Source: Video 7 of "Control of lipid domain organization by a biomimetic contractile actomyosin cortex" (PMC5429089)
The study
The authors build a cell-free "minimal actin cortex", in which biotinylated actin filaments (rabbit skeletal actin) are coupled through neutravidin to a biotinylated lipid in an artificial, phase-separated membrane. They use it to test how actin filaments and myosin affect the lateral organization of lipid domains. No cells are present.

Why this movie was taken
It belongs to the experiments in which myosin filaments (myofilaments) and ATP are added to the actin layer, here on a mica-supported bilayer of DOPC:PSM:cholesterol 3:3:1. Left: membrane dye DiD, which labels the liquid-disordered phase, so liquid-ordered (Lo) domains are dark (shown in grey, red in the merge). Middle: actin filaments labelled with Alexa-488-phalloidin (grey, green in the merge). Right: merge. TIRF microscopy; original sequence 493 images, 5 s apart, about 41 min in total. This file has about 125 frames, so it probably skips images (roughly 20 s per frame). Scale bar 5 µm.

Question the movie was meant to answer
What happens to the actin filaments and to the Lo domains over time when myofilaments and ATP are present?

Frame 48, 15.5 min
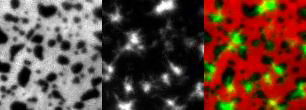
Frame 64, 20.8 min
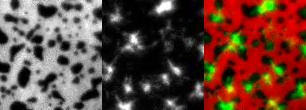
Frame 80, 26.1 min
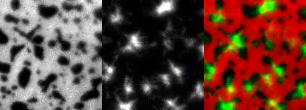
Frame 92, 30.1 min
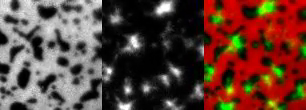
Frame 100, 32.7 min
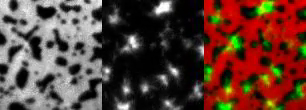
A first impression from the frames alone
An actin lobe over the contact collapses into the focus just before the two Lo domains fuse. Seen: through 23.1 min the focus has a separate lower right lobe. It draws into the core between 24.5 and 26.8 min, and the domains beneath show a neck by 28.1 min. By rough registration between panels the lobe lay over the strip that closed. Earlier, the same actin was the right leg of the arch, which shortened gradually from about 3.6 min, so this is the end of a contraction lasting over 20 min. The notes treat the focus as nearly still at fusion and do not link the two events. Inference: the lobe's collapse could have drawn anchored lipid across the strip or squeezed out disordered lipid; equally, it could have removed an actin barrier that kept the domains apart. These two readings have opposite signs. DiD in the strip had been falling earlier, so the collapse could be only the last step or a coincidence.

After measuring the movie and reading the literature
Actin moves into a gap as domains fuse
In one event in a cell-free membrane, a contracting clump of actin slid into the narrow gap between two ordered lipid patches and the gap then closed about six times faster, but most similar actin movements elsewhere in the same field did not close a gap.

What speaks against a wide claim comes first. This is one fusion in one field, in a strip near the resolution limit. No test of cause is possible from the movies, because the anchored lipid is not imaged and no collapse was triggered or blocked. A systematic test in the parent field gave only a weak effect. Of 39 other actin arrivals in gaps between ordered domains, 27 lost more DiD than matched controls (p = 0.024, uncorrected), yet only 9 lost more than 0.1 and only 1 lost more than 0.25; 13 of 32 departures did so relative to controls. Over 24 fusions, local actin fell in 13 and rose in 11. Timing within a fused site was not significant (p = 0.14).

Within those limits the observation is real. Video 7 is a crop of Video 5, so it could be measured at 5 s. The upper central focus had a separate lower right lobe, resting on the rim of the lower ordered domain with its flank over the disordered strip. After 24 min the lobe slid into the strip and joined the core: strip actin rose from 155 to 222, and the lobe's old place fell from 118 to 57. Strip DiD, which had been drifting down at 0.017 per minute, then fell at 0.108 per minute. The crop's greatest actin gain and greatest DiD loss share the same pixels.

Which came first is less certain. A fixed box puts the actin break about 0.95 min ahead; another DiD measure overlaps with actin; onsets from sigmoid fits slightly favour DiD; midpoints and end times favour actin. The safe statement is that actin finished moving about two minutes before the membrane settled. The pair was also already close: a lenient threshold joins it at 14-16 min.

The reader's two readings can be told apart here. Actin entered the strip and stayed, so clearing of a barrier does not explain this event. Drag of Lo-anchored lipid fits, and Figure 1 shows that the anchor prefers Lo, but drag itself is inferred; no shrinking source was found. Coincidence with an ongoing closure remains the main rival. Dimming of DiD by actin is excluded.

Video 6 shows the same order in the authors' own pulled fusion. The paper already reports contraction-driven fusion of ordered domains, proposes lipid drag, and shows this field before and after in Figure 3G, unmarked. Left as new is the timing of a single event. Branched actin on vesicles is known to do the opposite and block coalescence.

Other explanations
1. Coincidence: line tension or coarsening was closing an almost touching pair anyway. About 25%. For: long earlier decline; at fused sites the fusion window is not significantly more active (p = 0.14); most arrivals elsewhere do not close gaps. Against: sharp slope change, same pixels, rarity of DiD loss >0.25 in quiet gaps (0.03% of pixel samples).

2. Membrane bridges first and actin, which binds Lo, follows onto it. About 10%. For: sigmoid onset and a small DiD dip before the actin rise. Against: fixed-box breaks, midpoints and end times put actin first.

3. Removal of an actin barrier. About 3% here: strip actin rose about 43% and stayed up. Not excluded elsewhere; local actin fell in 13 of 24 fusions in Video 5.

4. Optical artefact. About 2%.

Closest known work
- PMC5429089 (opened, source; nearest): reports Lo domains fusing as actomyosin pulls them, with the lipid-drag model. Same system; this event is visible in Fig 3G. Left as new: only the timing of one event, in which actin fills a gap between two nearly stationary domains.
- PMC12499385 (opened): branched actin on Ld domains of vesicles blocks coalescence; opposite sign, no myosin in the experiment read.
- PMC3957580 (opened): static lipid-bound actin mesh prevents large-scale demixing; no contraction-driven fusion.
- PMC7175421: opening of abstract seen only.
- Koster et al. 2016: cited by the source; not found in the open collection, so untested.

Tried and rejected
- "Actin rises at a contact before fusion" as a rule: rejected. 24 fusions (the focal pair among them) against 392 never-fusing gaps of at most 3 px: signed actin change -0.15 against -0.87, p = 0.83; it fell in 13 and rose in 11. Fused contacts had more actin (72 against 20, p = 2e-7) and larger absolute change (8.8 against 2.0, p = 3e-6).
- After matching on actin, gap and time (19 of 24 matched): rearrangement 9.4 against 6.5, p = 0.049; |dA| p = 0.26; signed dA p = 0.44. Within-site timing p = 0.14.
- "Actin arrival closes gaps": weak only, 27 of 39 against 13 of 32 for departures, and large loss in 1 of 39. At a stricter cut (0.2): 19 of 26 (p = 0.03) and 15 of 22 (p = 0.13), so the contrast between arrival and departure is not robust.
- Actin over the strip rising from 56 to 137 between 2-4 and 8.5-10 min: DiD only 0.94 to 0.82.
- Area balance: inconclusive. Quenching: rejected.

